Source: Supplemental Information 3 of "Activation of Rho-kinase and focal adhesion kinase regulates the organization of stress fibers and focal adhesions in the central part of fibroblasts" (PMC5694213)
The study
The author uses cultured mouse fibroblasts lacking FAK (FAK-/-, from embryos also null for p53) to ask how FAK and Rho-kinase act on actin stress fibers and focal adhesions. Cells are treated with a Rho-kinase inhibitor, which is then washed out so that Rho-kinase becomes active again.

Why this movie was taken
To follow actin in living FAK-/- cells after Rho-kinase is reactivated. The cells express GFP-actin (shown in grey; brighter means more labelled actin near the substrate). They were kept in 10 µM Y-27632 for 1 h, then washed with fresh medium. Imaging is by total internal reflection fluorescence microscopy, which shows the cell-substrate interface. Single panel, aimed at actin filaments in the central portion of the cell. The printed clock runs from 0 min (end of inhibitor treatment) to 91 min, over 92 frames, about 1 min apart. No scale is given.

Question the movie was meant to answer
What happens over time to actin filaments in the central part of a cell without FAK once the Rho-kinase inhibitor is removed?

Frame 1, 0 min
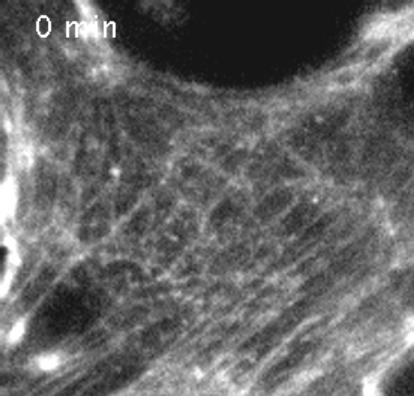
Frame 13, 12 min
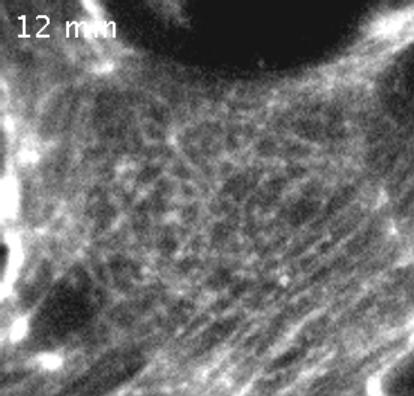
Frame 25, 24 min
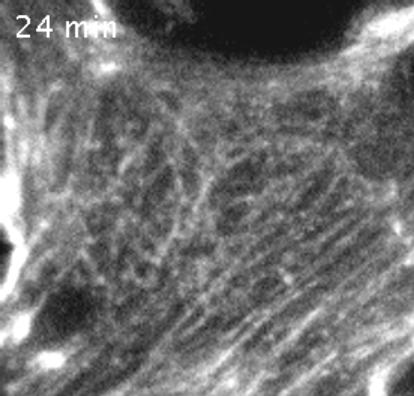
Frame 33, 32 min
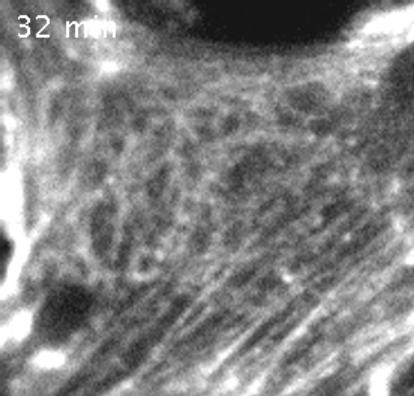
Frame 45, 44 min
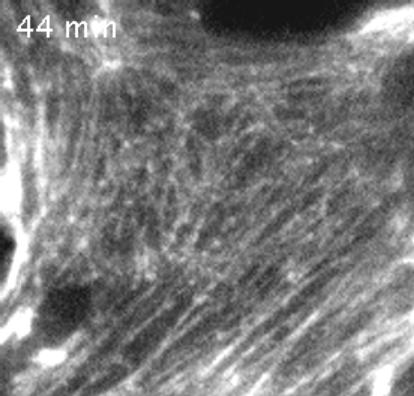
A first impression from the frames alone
The central actin node moves outward together with the concave margin instead of flowing inward. Seen: the node near the upper centre shifts step by step toward the concave margin between about 5 and 23 min. By eye, it covers roughly the distance the margin advances, so the gap between them changes little. A punctum on the flank, visible from about 12 to 41 min, stays almost in place, so stage drift is unlikely. Established: polymerization-driven protrusion usually comes with retrograde, inward actin flow. Inference: the edge and the mesh behind it translate outward as one sheet. That fits an edge straightening under tension, or the cell spreading as a body, better than lamellipodial protrusion, and the earlier notes left those two open. The mesh would then be sliding over the substrate, which is direct evidence of weak central anchorage.

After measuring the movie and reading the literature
Actin mesh slides outward after Rho-kinase is reactivated
In the one FAK-lacking fibroblast filmed for actin, the mesh under the cell slid about 3 micrometres toward a hollow cell edge over 18 minutes after the Rho-kinase inhibitor was removed, with the mesh moving before the edge rather than the two shifting as one stiff sheet.

Several tests this idea needs cannot be run: there is no wild-type or rescued cell filmed for actin, no myosin or adhesion label in this cell, and no second cell. Everything below concerns one cell.

The actin node does move toward the concave edge. Two tracking methods and a kymograph follow it without a break. The low-power movie shows the same cell, and debris on the glass reveals a slow stage drift the first reader thought unlikely. It explains about a tenth of the outward motion. After correction the node moves about 20 px over frames 6-24, roughly 3 µm.

The node is representative. All 27 upper-mesh patches that passed quality control move outward; the left flank moves about a fifth as far and the lower stress-fibre band stays put. About 63 of 90 grid positions failed the long-track check, but frame-to-frame matching with nearly all positions agrees.

The reader's "one sheet" holds for net distance only: the edge advances 17-20 px over the same frames. The schedules differ. In frames 1-13 the mesh moves 1.2-1.4 px/min and the edge 0.24-0.57; in frames 13-31 the edge (1.03-1.64) is faster than the mesh (about 0.8). This holds for five edge definitions, including three normalised for the brightness rise at frames 15-17, but shorter windows disagree among definitions, so finer timing is not claimed. No inward flow was found, so lamellipodial protrusion is a poor fit, and that part of the interpretation stands.

Before the printed zero, mesh motion was several times slower, though not absent, and the concave edge was sinking inward. Recovering contractility at an arc held between adhesions would fit, and such a balance is already described. However, the mesh starts moving a few frames before the printed zero, near a probable medium change, and the low-power frames have no clock. Retraction of the lower-right corner may contribute, although its pace does not follow the declining mesh flow.

Sliding over the substrate is plausible, since the paper counts few central adhesions in these cells, but this is not "direct evidence" of weak anchorage: renewed assembly is not excluded, and a cell with FAK might do the same.

The paper neither describes nor measures this movement; Fig. 4 only displays the frames. Rho-driven actin flow of similar extent is known. I rate it a new case of a known kind. What is left as new is the mesh moving before the concave edge, in one cell.

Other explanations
1) One rigid sheet pulled by a straightening edge (the reader's reading). For: net mesh and edge shifts match over 6-24; the edge becomes less hollow by eye. Against: mesh precedes edge in frames 1-13, edge is faster in 13-31, and displacement is graded. As a rigid sheet about 10%; edge tension contributing to the later advance about 45%.
2) Cytoplasm or mesh pushed by retraction of the lower-right corner. For: the corner retracts up-left over the same period. Against: corner retraction stays about 4 px per 10 frames while mesh flow drops from 4.2 to 1.9 after low-power frame 86, and the stress-fibre band hardly moves. About 30% as main driver.
3) Lamellipodial protrusion with retrograde flow. Against: no inward flow in the upper mesh in any window from frame 1 to 56 and no bright band at this edge by eye. About 5%.
4) Stage drift. Present, but (+3.8, -2.1) px against a -22.5 px raw shift. About 1% as the cause.
5) Different puncta linked, or focus change. Against: continuous kymograph, two methods, region-wide field, no sharpness break in frames 6-24. About 3%.
6) Edge timing produced by brightness change. Tested with normalised and gradient edges; the coarse lag survives, finer timing does not. About 20%.
7) Renewed assembly on the outer side of strands rather than sliding. Untested; about 15%.

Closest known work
Nearest opened: PMC5477492 (passages). Local light activation of RhoA drives actomyosin flow along stress fibres toward the activated zone, about 3 µm in 15 min, reversing on relaxation. Same: Rho-driven movement of existing actin structures on the same scale. Differs: local activation along stress fibres, not a mesh moving to a concave edge after inhibitor removal.
PMC8391736 (passages): concave arcs follow a balance of line and surface tension; cytoskeletal flow seen at arcs. Differs: myosin knockouts on micropatterns, no washout.
PMC4766498 (passages): Y-27632 removal makes fibroblast edges retract at once. Same washout. Differs: edges move inward; here this concave edge moves outward while the lower-right corner retracts.
PMC7877910 (passages): myosin reorganises the ventral mesh into thin stress fibres; occasional slow actin flow toward the adhesion. Differs: no bulk outward mesh flow in the passages read.
PMC7017285 (listing only): FAK and cell elongation.
From memory, unchecked: forward flow of cell-body actin meeting retrograde flow at a convergence zone; searches 27, 30 and 36 did not retrieve it.
Left as new: in one FAK-/- cell, the bulk outward shift of the mesh toward a concave edge and its lead over that edge.

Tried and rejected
First drift script failed on a library argument, replaced by debris tracking. Fixed-threshold margins along single columns were noisy and the quadratic arc fit unstable, so no curvature number is claimed. A half-maximum margin above the node jumped into the cell in some frames. Edge timing was retested with brightness-normalised and gradient edges after I saw that brightness rises at frames 15-17; this removed my finer claim that the edge clearly continues while the mesh has stopped in frames 31-37, since definitions there range from 0.6 to 2.6 px/frame. Low-power frames 1-10 hold a large shared shift and 53-55 blur or refocus; both left out of the baseline. Main frames 37-38 hold a focus change and were skipped. Searches: checks.

